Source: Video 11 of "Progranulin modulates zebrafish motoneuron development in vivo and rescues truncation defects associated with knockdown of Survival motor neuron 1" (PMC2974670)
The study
The authors change progranulin (PGRN) levels in zebrafish embryos, using antisense morpholinos (MO) to block translation or injected mRNA to over-express it. They examine primary motoneurons of the spinal cord and swimming behaviour, and test whether PGRN interacts with other genes that act in motoneurons, including smn1, the zebrafish counterpart of the human gene mutated in spinal muscular atrophy.

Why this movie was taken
It is one of a set of touch-response and avoidance-swimming tests. These embryos were injected at the 1- to 2-cell stage with smn1 MO (stated dose 9 ng, two MOs together) plus human PGRN mRNA (stated dose 100 pg), and filmed at about 48 h post fertilisation. The printed label reads "smn1 MO+hPGRN mRNA". Single greyscale view of whole embryos, with no fluorescent marker; companion movies show other treatments. No clock or scale bar is visible in the frames supplied; frame interval and scale are not stated.

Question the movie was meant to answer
How do embryos given both smn1 MO and human PGRN mRNA respond to touch, and do they swim, how far and how strongly?

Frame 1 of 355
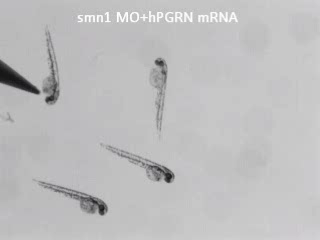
The system is the touch-escape circuit of four two-day-old zebrafish embryos. In wild-type embryos, a touch to the head excites trigeminal sensory neurons and a touch to the trunk or tail excites Rohon-Beard neurons. Both drive hindbrain and spinal interneurons, which recruit motoneurons on alternating sides. The primary motoneurons, with axons reaching the segmented axial muscle, power the fast initial bend, and by about 48 h a touch normally triggers a burst of swimming that carries the embryo away. In other work, loss of Smn leaves motor axons shortened or abnormally branched, which should weaken this output. The touch therefore asks whether embryos with reduced Smn, but supplied with human PGRN, can still turn sensation into propulsion. Motor axons cannot be seen here, so behaviour is only an indirect readout of them.

At this moment all four embryos appear to be at rest, lying on their sides with no trunk bent into a swimming curve. Their pigmented eyes, large yolks and long, nearly straight trunks and tails indicate that the body axis has formed without gross deformity, so any swimming failure would not simply reflect a curled body. The probe sits beside the yolk and head of one embryo, with contact not yet clear, and no response is visible.

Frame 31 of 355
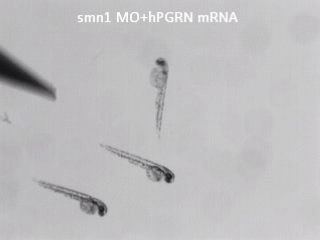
The touched embryo converts a head stimulus into a full escape, so its path from sensory neurons through hindbrain and spinal cord to trunk muscle works well enough for propulsion. It stays still while the probe moves from beside the yolk onto the head, then appears as a motion-blurred streak lying crosswise to its resting axis, and soon afterwards it has left the field. The turn and departure are too large for a push by the nearly stationary probe. Probably trigeminal input recruited Mauthner-type hindbrain neurons and then primary motoneurons for the initial bend, followed by alternating tail beats; the individual bends are not resolved. The delay need not mean slow sensation, because overlap in the image does not prove contact.

The three untouched embryos remain still, which argues that the touch triggered the swim. This fits preserved motor output with PGRN, but one embryo cannot show rescue without smn1 MO alone for comparison, and its swim distance is only a minimum.

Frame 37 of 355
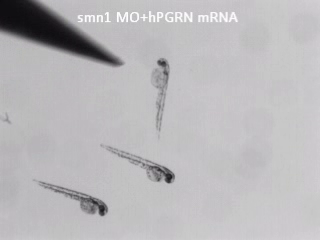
The three remaining embryos stay at rest, and their motor circuits produce no visible swimming while the probe travels toward the head and yolk of the next embryo without reaching it. None bends its trunk or changes its heading. The stillness says nothing about weakness from Smn loss, because no tactile stimulus has yet been delivered to these embryos. In other work, the spontaneous coiling of the first day has largely subsided by 48 h, and visually triggered startle appears only at about three days, so even a wild-type embryo would probably ignore an approaching probe. Water moved by the probe also evokes no visible escape here, although that stimulus may be too weak, or the young lateral line too immature, to recruit the hindbrain.

This quiet baseline matters for the coming test: if this embryo swims at contact, touch will be the likeliest trigger. The first embryo has not returned to view, so its swim distance remains a minimum.

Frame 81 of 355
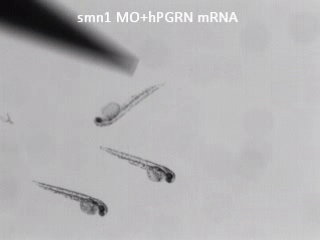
The second embryo responds to head touch with a turn but travels little, so its circuit can start an escape without carrying it far. It stays still while the probe lies over its head, then abruptly reorients by roughly 120° and ends with the opposite flank facing up. The probe barely moves, so active trunk contraction is more likely than a push. Probably hindbrain escape neurons recruited primary motoneurons for a strong first bend; any later tail beats are unresolved.

The embryo now lies straight and sharply outlined, its head about one body length from where it began but its trunk displaced by only about half a length. The first embryo left the field, so output varies within this group. Short travel could mean motor weakness that PGRN only partly corrects, a glancing touch, or ordinary variation; this movie cannot separate them. The two untouched embryos remain still, again tying movement to touch.

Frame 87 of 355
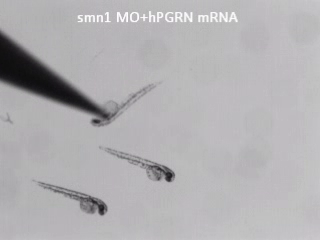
The second embryo is being stimulated again but has not yet launched another escape. Its whole body slides a few percent of a body length headward as the probe sweeps in, before the tip overlaps it. This is probably drift in stirred water or the last coasting of its earlier turn. It then holds still as the tip comes down over the yolk and reaches the junction of yolk and head. There the eye looks stretched and flatter while the trunk and tail barely shift. The trunk stays as straight as before, so motoneurons have probably not yet contracted axial muscle, although the very start of a response cannot be excluded.

The altered eye may mean that the probe is rolling the head, or that water bulging around the tip distorts the view, so contact is likely but not certain. If it is real, the skin here is probably supplied by trigeminal or anterior Rohon-Beard endings. The lack of a bend need not mean weak motor output: contact may be only just starting, or the escape circuit may be briefly less responsive after its recent turn. The two untouched embryos remain at rest.

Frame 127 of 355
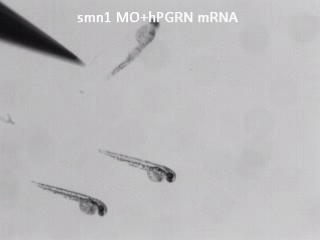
The second embryo now turns its escape into propulsion, so its small displacement after the earlier touch was not the limit of its motor system. While the probe rests on its head and then shifts slightly toward the yolk, the embryo stays straight. It then abruptly swings through roughly 160° and appears motion-blurred, already pointing away from the probe. Its head next advances about another two-thirds of a body length along the new heading, for a total displacement of about one and a half. The probe barely moves at launch, so this is active swimming, probably a strong first bend from primary motoneurons. The tail trails to one side at launch, then is fanned and curved to the other. This suggests left-right alternation by the spinal circuit, although single beats are not resolved.

The long wait may reflect a weak, steady press or slowly adapting responsiveness; without a contact time, latency cannot be measured. This response weakens the idea of fixed motor weakness and favours variation in stimulus or excitability. The neighbouring embryo tilts only slightly, probably in the wake, and neither untouched embryo swims.

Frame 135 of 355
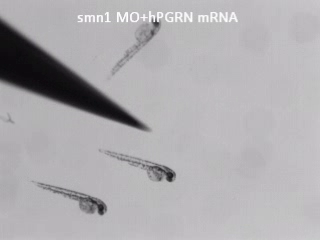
The second embryo has ended its swimming bout: it holds its place as its trunk straightens and its body rolls slightly toward its side. With almost no forward travel, this looks like trunk muscle relaxing and the embryo settling passively, as two-day-old embryos usually do before the swim bladder inflates and balance control matures. The escape therefore ended at about one and a half body lengths, which is clear propulsion. It cannot be called shorter than the first embryo's swim: that embryo started near the edge and needed only about one body length to leave view. In wild-type embryos, the spinal circuit outlasts a brief touch but then falls silent, so stopping is not itself a defect; whether this bout is abnormally short needs the companion treatments.

The probe passes close to its tail tip without evoking another bend. Contact is not clear, so this does not demonstrate failed Rohon-Beard sensation or fatigue. The probe then approaches the third embryo, which stays still, as does the fourth; neither has yet been tested.

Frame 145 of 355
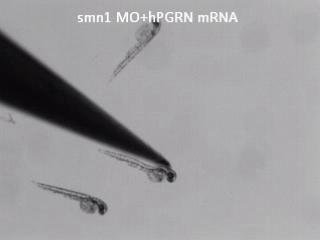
The third embryo's escape circuit is only now reaching its test, and it has produced no movement yet. The embryo stays straight and on its side while the probe comes down toward its back, ending with the tip at the dorsal surface just behind the eye, about where the hindbrain meets the anterior trunk. Skin here is probably supplied by trigeminal endings and the most anterior Rohon-Beard neurons, both of which can recruit hindbrain escape neurons. The tip overlaps the embryo only at the end of the interval and the body is not clearly pushed, so contact may be just beginning or not yet made. The lack of a bend therefore cannot be read as motor weakness.

The second embryo holds its new position without starting another swim, which supports the earlier reading that its bout had ended. The fourth also remains at rest, so swimming in this group still appears only after a touch.

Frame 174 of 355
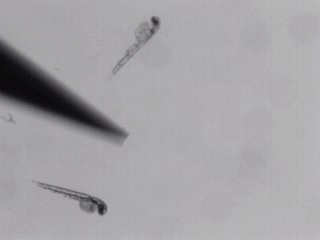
The third embryo answers its touch with a full escape, taking its circuit from rest to strong propulsion. Its head stays in place while the probe tip slides from its back onto the head. The trunk just behind the head looks dented away from the shaft, more likely pressure or a distorted view through the disturbed water surface than muscle contraction. It then becomes a wavy, motion-blurred streak lying roughly crosswise to its resting axis and pointing away from the probe, and soon afterwards it is gone from the field. The nearly stationary probe cannot account for this. The scalloped blur suggests alternating left and right trunk bends, probably a spinal swimming rhythm following the first turn, although single tail beats are not resolved. Because the embryo was lying on its side, it probably rolled as it launched.

Its travel is a minimum of just over one body length. Two of three touched embryos have now left the field, and the second also swam, so strong motor output is common here. That fits preserved motoneuron function with PGRN, but rescue still needs the smn1 MO comparison. The second and fourth embryos stay at rest.

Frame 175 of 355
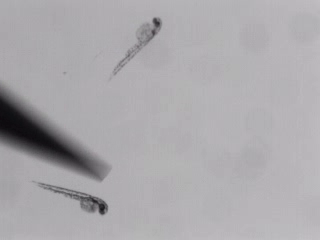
Both remaining embryos' swimming circuits stay silent as the probe moves away from where the third embryo launched and toward the trunk of the untested fourth. The tip stops short of that embryo's back, so its skin endings have probably not been touched and its stillness says nothing about Smn-dependent motor strength. Its trunk stays straight and its heading is unchanged.

Each embryo shifts by only a few percent of a body length or less, without bending, while the background of the dish does not move. That suggests passive drift in water stirred by the probe rather than motoneurons contracting axial muscle. If water did move over them, the flow was not enough to trigger an escape, in line with the earlier approaches. The third embryo has not returned, so its swim distance remains a minimum.

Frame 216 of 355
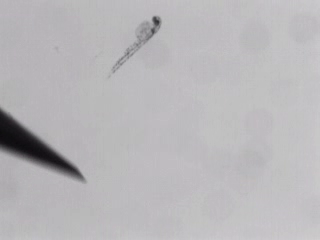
The fourth embryo now escapes too, its circuit turning a touch near the head into a swim that takes it out of view. It does not launch when the probe first crosses its trunk and yolk, although the trunk looks strongly arched beside the shaft. When the probe draws back, the trunk is nearly straight again, with the head and tail tip where they began. As the tip returns to the back of the head, the trunk curves again, this time to the other side of the shaft. A curve that follows the probe and vanishes with it is more likely passive pushing, or a view distorted by water raised around the probe, than slow muscle contraction. With the tip on the head, the embryo launches: a blurred streak crosswise to its resting axis is already leaving the field, and then it is gone. The probe barely moves, so trigeminal input probably drove a strong turn and swim.

It started near the edge, so exit proves only about 0.7 body length of travel. All four embryos have now swum after touch, consistent with preserved motor output but not proof of rescue by PGRN. The second embryo, the only one left in view, stays still.

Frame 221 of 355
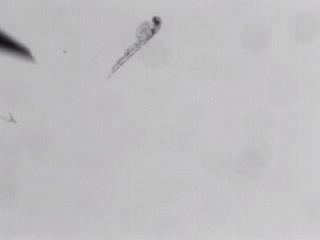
The second embryo, the only one left in view, keeps its swimming circuit silent: its trunk stays straight, its heading is unchanged, and it continues to lie on its side while the probe sweeps quickly away from where the fourth embryo launched. The tip ends up well short of this embryo's tail, so no skin ending has been touched and the stillness is not a failed response.

A small drifting particle between the probe and the tail shifts by about a tenth of a body length, suggesting that the sweep stirs the nearby water. If that flow reached the embryo, it was too weak to recruit hindbrain escape neurons, as with the earlier passes. This embryo swam when touched before, so its quiet is better read as normal rest between stimuli than as motoneuron weakness from Smn loss. None of the escaped embryos has returned, so their swim distances remain minimum values.

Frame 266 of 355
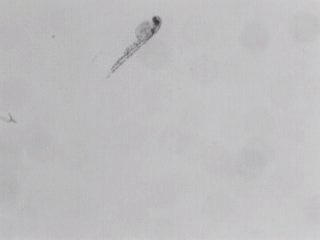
The second embryo keeps its swimming circuit silent now that the probe has left the field. It starts no swim and shows no bend, roll or change of heading. In wild-type embryos of this age, spontaneous swimming is infrequent and long rest between touches is normal, so this quiet does not indicate weak motoneurons. It also shows no sign of a delayed or repeating motor burst: activity in this embryo has so far appeared only around touch.

The embryo stays put while a small particle nearby drifts about a quarter of a body length, fastest just after the probe's sweep and more slowly later. The embryo is probably resting on the dish floor, being denser than water without an inflated swim bladder. None of the three escaped embryos has come back, so their full swim distances remain unknown.

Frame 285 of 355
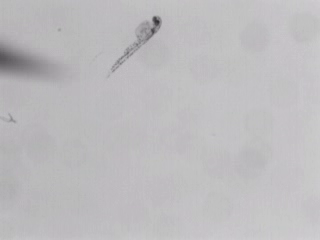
The second embryo still shows no motor output: its trunk stays straight and its head and tail tip hold their positions, even as the probe comes back into the field toward its tail. The blurred tip is still roughly 0.4 body length from the tail, so the skin has not been touched and this stillness is not a failed escape. A drifting particle nearby moves only about a tenth of a body length, mostly before the probe appears, so residual flow in the water persists without recruiting a swim.

The long rest gives the escape circuit time to recover from its earlier bouts, making a repeat touch a cleaner test of whether it can launch again. If contact comes at the tail, Rohon-Beard neurons would be the likely sensors. In wild-type embryos, tail touch usually evokes forward swimming with less turning than head touch.

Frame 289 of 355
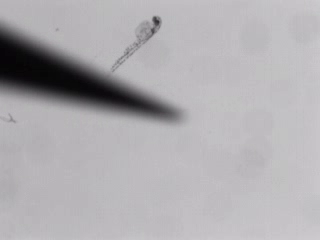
The second embryo keeps its swimming circuit silent as the probe shaft crosses in front of its tail tip. Its trunk stays straight, with no bend, roll or change of heading, although the shaft arrives abruptly and pushes on until its tip is about one body length beyond the tail.

The shaft is strongly out of focus while the embryo's pigment is sharp, so the probe is probably passing above the tail without touching it. If so, the Rohon-Beard endings of the tail have not been stimulated, and this is not a failed escape or evidence of motoneuron weakness from Smn loss. A very light brush of the tail fin cannot be excluded, because the tip is now hidden, but any contact did not displace the visible body.

The looming shadow also evokes no startle, as expected before visual escape matures. The tail-touch test anticipated earlier has therefore not clearly taken place.

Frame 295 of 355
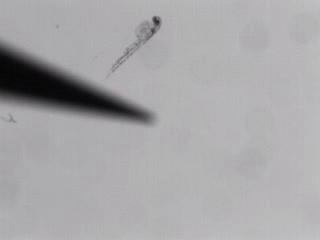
The second embryo still produces no motor output as the probe shaft moves slightly further over its tail, then draws back and uncovers it. The tail tip, hidden before, is now visible: it is straight, in line with the trunk and not pushed aside, and the head and yolk have not moved. This supports the earlier reading that the out-of-focus shaft passed above the tail. A brush too light to shift the tail could have occurred, but it recruited no swim.

The Rohon-Beard endings of the tail were therefore probably not stimulated, so the silence reveals nothing about whether low Smn weakens this embryo's motoneurons. The exposed tail also shows no small flick that the shaft might have concealed at the end of the interval, although a brief one while it was covered cannot be ruled out. The embryo remains rested and available for a genuine touch.

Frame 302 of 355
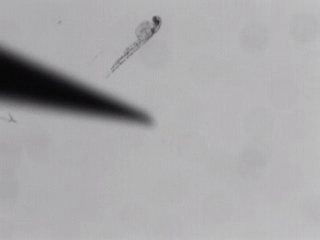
The second embryo keeps its motor circuits silent: its trunk and tail stay straight, and its head, yolk and tail tip hold their places. The probe shaft moves a little further from the tail and then part of the way back. Its tip briefly looks sharper, probably as it dips closer to the embryo's level, then blurs again. Throughout, the shaft clears the tail and the tip remains well over half a body length from it, so no skin ending has been touched and this is not a failed escape.

If the dip stirred the water, any flow reaching the embryo was too weak to recruit a swim. The uncovered tail shows no flick or delayed bend, so there is still no sign that the shaft's earlier pass triggered a motor response. This adds nothing for or against PGRN preserving motor output when Smn is reduced; the embryo's earlier touch-evoked swim remains the relevant evidence.

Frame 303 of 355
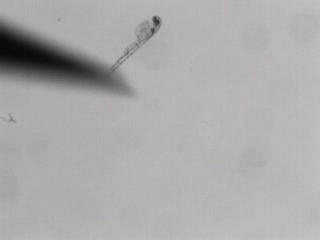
The second embryo still produces no motor output as the probe jumps by almost half a body length and its shaft comes to overlie the tail tip again. The head, yolk and trunk hold their places, and the tail shows no flick.

The shaft is now even more blurred, and the end of the tail shows faintly through its edge, still straight and in line with the trunk. The probe has therefore probably been lifted further above the embryo, leaving the Rohon-Beard endings of the tail untouched, so this is not a failed escape. A single frame step is also too short to exclude a response that is only about to begin. The silence again says nothing about motoneuron strength under reduced Smn; at most, the quick lift and any water it stirred have not yet recruited a swim.

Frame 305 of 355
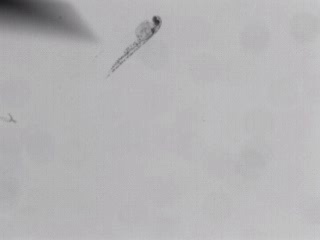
The second embryo keeps its motor circuits silent as the probe is lifted off its tail. The probe jumps back by about four-fifths of a body length, and its blurred tip now hovers on the yolk side, over a third of a body length from the trunk. The uncovered tail is straight and in line with the trunk, and the head and yolk have not moved.

The last note left open a response about to begin. None has appeared, and the undisturbed tail supports the view that the shaft passed above it, leaving its Rohon-Beard endings probably unstimulated. Only one new image has been added, so the interval is still brief, but this fast sweep, and any water it stirred, has not yet recruited a swim. This remains quiet between stimuli rather than a failed escape, so it says nothing about motoneuron strength under reduced Smn with added PGRN.

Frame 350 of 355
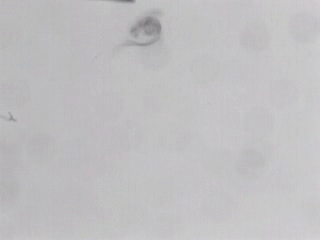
The second embryo answers a head touch with vigorous, repeated trunk bending but, so far, little net travel. It stays straight while the probe comes into focus and its tip slides from the yolk-head border onto the head. The embryo then folds into a compact blur just beyond the tip, its tail sweeps out in a loop, it nearly straightens along its original heading, and it curls tightly again close to its starting place. Because the last curl comes with the probe almost out of the field, axial muscle contraction, not a push, must be driving it.

Trigeminal input probably recruited hindbrain escape neurons and primary motoneurons for a strong turn. The straightening followed by a second curl suggests more than one large bend, with bending so far poorly converted into thrust; the others were already leaving view within one to three new images of their first movement. The response supports working motor output, and supports reading the earlier stillness as lack of contact. The limited travel could reflect uneven left-right drive, incomplete correction of reduced Smn by PGRN, or immature balance, and the bout is still unfinished.

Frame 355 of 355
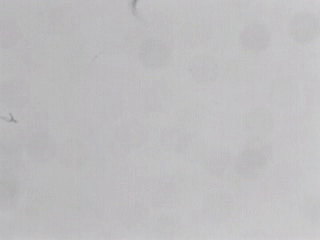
The second embryo turns its bending into forward thrust and swims out of view. It uncoils from its tight curl into a long, wavy body and leaves head first, with only the tail trailing. The probe is no longer visible, so axial muscle must be driving this. The end of the tail hooks to one side while leaving and is curved the other way by the last frame, which suggests left-right alternation by spinal interneurons and motoneurons, although the beats are sparsely sampled.

The final curl therefore led straight into propulsion, so the bends that went before did not prevent an escape; they may have been an extended turning phase or a few poorly aimed beats. Leaving view from so near the edge required only about one body length of travel, so this bout cannot be ranked above the embryo's earlier swim of about one and a half.

All four embryos have now swum out of view after touch. That is consistent with PGRN preserving motor output when Smn is reduced, but rescue, full distance and motor-axon structure cannot be judged without smn1 MO alone, wider views and axon labelling.

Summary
The touch-escape circuit links skin sensory neurons to hindbrain escape neurons, spinal interneurons, motoneurons and trunk muscle. In other work, Smn loss damages motor axons (PMC4895340), which should weaken its output. Here four straight-bodied embryos rested on their sides (frame 1), and swimming appeared only around touch. The first embryo left the field after a head touch (by frame 31). The second turned by roughly 120° but travelled little (by 81), then swam about one and a half body lengths when stimulated again (87–127) and stopped by 135. The third escaped by 174, its scalloped blur suggesting alternating trunk bends. The fourth left by 216. The second, now alone in view, stayed silent while the probe swept nearby or passed above its tail (216–305). After a head touch it bent strongly and repeatedly near its starting place (341–350) and then swam out, its tail curving to alternate sides (by 355). Probably trigeminal input drove these escapes; neurons and motor axons were not visible.

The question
The movie answers partly. Embryos given smn1 MO and human PGRN mRNA do respond to touch and swim actively: all four left the field, shown by frames 31, 174, 216 and 350–355, and none returned. Strength is often high, but varies: the second embryo made a turn with little travel (81), a bout of about one and a half body lengths (127–135), and a slow-to-progress final exit. Exit distances are minimum values of only about 0.7 to just over one body length, because most embryos started near an edge; speed and latency cannot be measured without a time scale or contact times. In the companion movies, all three embryos given smn1 MO alone ended in view: one swam vigorously but in loops, leaving view and coming back, and two turned and moved about one body length or less. All four uninjected embryos left, although one first stopped after roughly 1.2 body lengths. So smn1 MO alone does not abolish swimming, and a short first bout is not abnormal by itself; the difference lies in swimming away. The comparison fits improvement by human PGRN, but with three or four embryos per movie and uneven touches it does not prove rescue.

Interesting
1. The same embryo gave three responses of different vigour (81, 127, 341–355). This could reflect stimulus strength or changing circuit excitability rather than fixed motoneuron weakness. I am sure of the variation, unsure of the cause. Calibrated, repeated touches with high-speed filming and motor-nerve recording would test it.

2. The second embryo's last response went through repeated large bends with little travel before it left (341–351), whereas the others were leaving within one to three new images of first moving. This could be an extended turning phase, uneven left-right drive, or a trace of reduced Smn, since an embryo given smn1 MO alone swam in loops. I am fairly sure of the bends, unsure of the meaning. Filming many embryos per treatment at high speed, and measuring path straightness, would test it. By contrast, the fourth embryo's trunk curve before launch (183–203) followed the probe and nearly vanished when it withdrew, so it was probably passive bending or a distorted view.

3. Escapes followed contact near the head, while probe sweeps, an overhead shaft (216–305) and a pass over the fourth embryo's trunk and yolk (179–189) evoked none. I am moderately sure of this pattern, but it does not show that direct touch is required: in other work a water jet aimed at the head evokes a bend at two days (PMC7168183), so the flow here may just have been weak, and trunk or tail contact was never certain. Controlled water jets and separate head, trunk and tail touches, compared with uninjected siblings, would test whether Rohon-Beard-driven swimming is equally preserved.

